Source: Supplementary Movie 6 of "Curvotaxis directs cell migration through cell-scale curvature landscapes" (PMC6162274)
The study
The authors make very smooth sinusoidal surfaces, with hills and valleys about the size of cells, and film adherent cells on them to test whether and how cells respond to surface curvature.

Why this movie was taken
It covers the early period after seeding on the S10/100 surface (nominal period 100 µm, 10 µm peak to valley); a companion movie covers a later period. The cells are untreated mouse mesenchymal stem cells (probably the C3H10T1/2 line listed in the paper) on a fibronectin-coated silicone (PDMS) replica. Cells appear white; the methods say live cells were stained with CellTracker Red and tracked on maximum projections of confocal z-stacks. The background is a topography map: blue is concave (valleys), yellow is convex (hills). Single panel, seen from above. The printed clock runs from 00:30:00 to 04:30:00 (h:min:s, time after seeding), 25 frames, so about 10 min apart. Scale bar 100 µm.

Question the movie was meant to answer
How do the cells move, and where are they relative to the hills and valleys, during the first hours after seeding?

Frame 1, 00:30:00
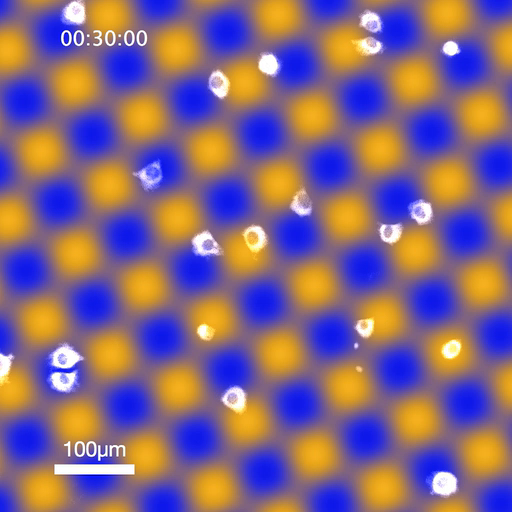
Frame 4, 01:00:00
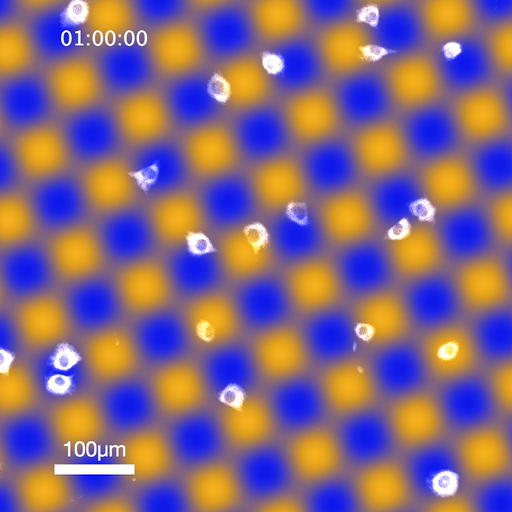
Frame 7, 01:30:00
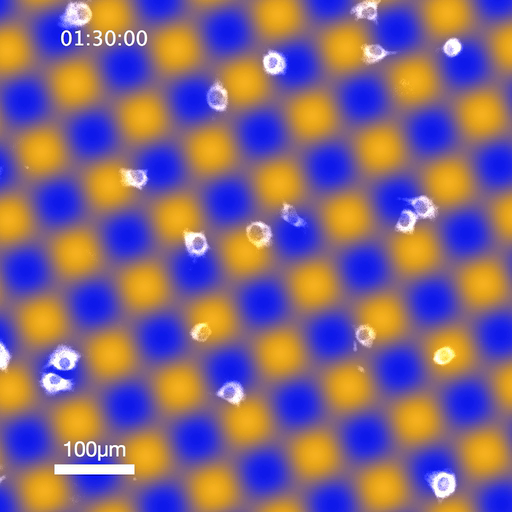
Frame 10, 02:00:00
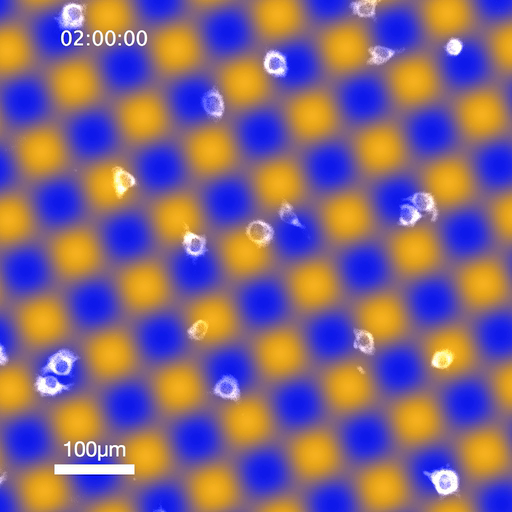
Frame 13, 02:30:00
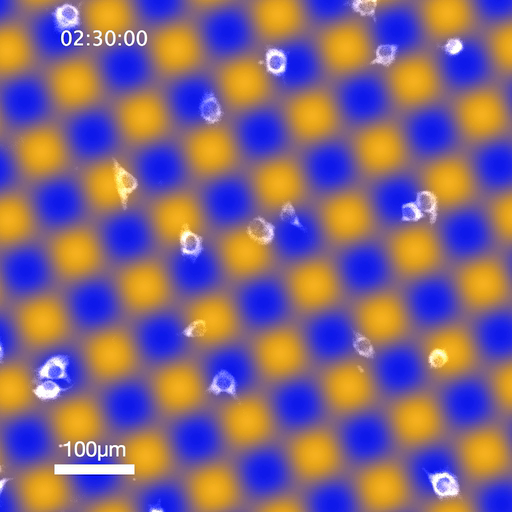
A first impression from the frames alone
The valley pair pivots one way, then swings back further the other way while staying in contact. Seen: the line joining the two nuclei runs straight across the valley at 00:30. It tilts clockwise by roughly 35-40 degrees by about 02:00, then turns anticlockwise by roughly 80 degrees by about 04:00 (my estimates from the contact sheets). The partners stay touching or nearly so. The notes record outward drift but not this reversal. Known: cell doublets confined to adhesive islands can rotate persistently when their polarities are matched head to tail. Inference: the concave bowl may act as a soft confinement that starts rotation. The reversal comes as both partners put out longer processes (about 02:20-03:00), so anchoring one process to the rim could switch the torque. Two cells crawling independently could give the same swing.

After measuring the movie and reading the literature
A cell pair swings, then swings back
In one pair of neighbouring stem cells that started astride a valley, the line between the nuclei turned about 36 degrees one way and then about 80 degrees back, because first one cell and then the other crawled to the same side as both left the valley.

The decisive tests cannot be run: there is no flat-surface movie, no junction, polarity or force marker, and none of three other close pairs swung back. What follows concerns one pair.

In that pair the first reader saw correctly. Thirty minutes after seeding, two bright cells sit astride a valley bottom. The line joining their nuclei turns from 85° to about 120° by 01:40-02:30, then back to 41° at 04:30. Marking error is 1-2.6 px; the 80° return exceeds any noise tested, while the 36° first leg exceeds 2 px noise but not the worst case. Stage drift cannot make it.

The two legs have different owners. In the first, the lower cell moves about 14 µm sideways and the upper barely at all; in the second, the upper moves about 25 µm the same way and the lower about 4. The axis reverses because the second cell passes the first. Contact needs qualifying: a dark gap of 4-8 µm separates the bodies in frames 1-12 and largely closes later. Nor does the bowl look like the driver of the larger swing, which happens as the midpoint travels from 15 to about 30 µm from the minimum. The first leg, however, did occur near the bottom.

Whether the cells are coupled is open. Their overall steps correlate no better than chance, and their sideways steps alternate (r about -0.5), weakly opposed at the beginning and end. Surrogate pairs of separate tracks held at pair distance reach the observed range in 24% of cases and reverse by 33° or more in 20%, but match both sizes in only 2.8% (1.7-3.1%). This leaves room for attachment. Because the pair was selected after viewing, it does not demonstrate it.

Elsewhere, 3 of 3 other close pairs turned 50-64° one way: one in this movie, two in Movie 7 (hand-read at 3-8 frames each; one is cut by the image edge). Turning is ordinary for neighbours here; the reversal is 1 of 4.

The paper says early cells explore freely and plots single-cell tracks; I found no pair angle in the text searched or in Figs 3 and 7 and Supplementary Fig. 3. Reverse turns of doublets are established without curvature (PMC8491951; PMC4824460), and passing a neighbour is a recognised encounter outcome (PMC5161303).

Verdict: a real, modest, single event. Sequential passing is seen; independent or weakly attached crawling is inferred at about 65%. Curvature-started rotation and torque switching are unsupported.

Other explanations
1. Coupled doublet turning with a reverse turn: about 20%. For: negative sideways correlation, weakly opposite motion at start and end, narrow spacing, 2-3% joint null. Against: in the two main legs one cell does nearly all the moving and both go the same way; no full turn; bodies apart in frames 1-12.
2. Concave bowl confines the pair and starts rotation: about 5%. For: midpoint on the minimum at the start, and the first leg happens within about 8 µm of it. Against: the larger leg happens while leaving; 3 of 3 other close pairs turn 50-64°, 2 of them not sitting within a valley. No flat comparison.
3. A process anchored to the rim switches the torque: about 8%. For: long processes from the lower cell around frames 12-16, when the angle begins to turn. Against: the lower cell then moves 3.9 µm, the upper 25.2. No adhesion or force marker; untested.
4. Marking error, drift or display artefact: about 2% for the whole event; more for the exact size of the first leg.

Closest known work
PMC8491951 (opened), nearest: 57 MDA-MB-231 doublets on a two-dimensional culture surface; rotation almost invariable, abrupt reverse turns common but intermittent, described as position swapping rather than rigid rotation. Same: two neighbours change relative direction and reverse, without a bowl. Differs: cancer cells, many full turns; here under a quarter turn, one pair, sequential same-side motion.
PMC4824460 (opened): pairs rotate on adhesive micropatterns and reverse from time to time in the model, 'as experimentally observed for MCF10A-cells'. Differs: flat islands, daughters after division.
PMC5161303 (opened): model of two-cell collisions on stripes with reversal, sticking, walk-past and chaining; cites about 2% walk-past in neural crest cells. Same: one cell passing its neighbour. Differs: head-on collisions on stripes, cells end pointing in opposite directions.
PMC6162274 (source, opened): same movie, single-cell curvotaxis.
PMC10039078 (not opened, abstract): rotating spherical tissues, multicellular.
Left as new: only that one such event is seen in untreated mouse mesenchymal stem cells leaving a concave valley.

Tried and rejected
Automatic nucleus refinement drifted into background and was discarded; component version replaced the lower nucleus mark in only 4 of 25 frames. Scale-bar pixel measurement failed. Strict linking gave only 8 full tracks; relaxed for the null; static scale-bar object removed and null rerun. Positive step correlation failed its permutation test and is withdrawn. A check gap values for frames 10-16 may include the dark nucleus; replaced by a check. First crops of other pairs were mis-placed, redone and marks checked on an overlay. Fitted topography is approximate because cells enter the fit. Movie 3 pair had no trackable second nucleus.

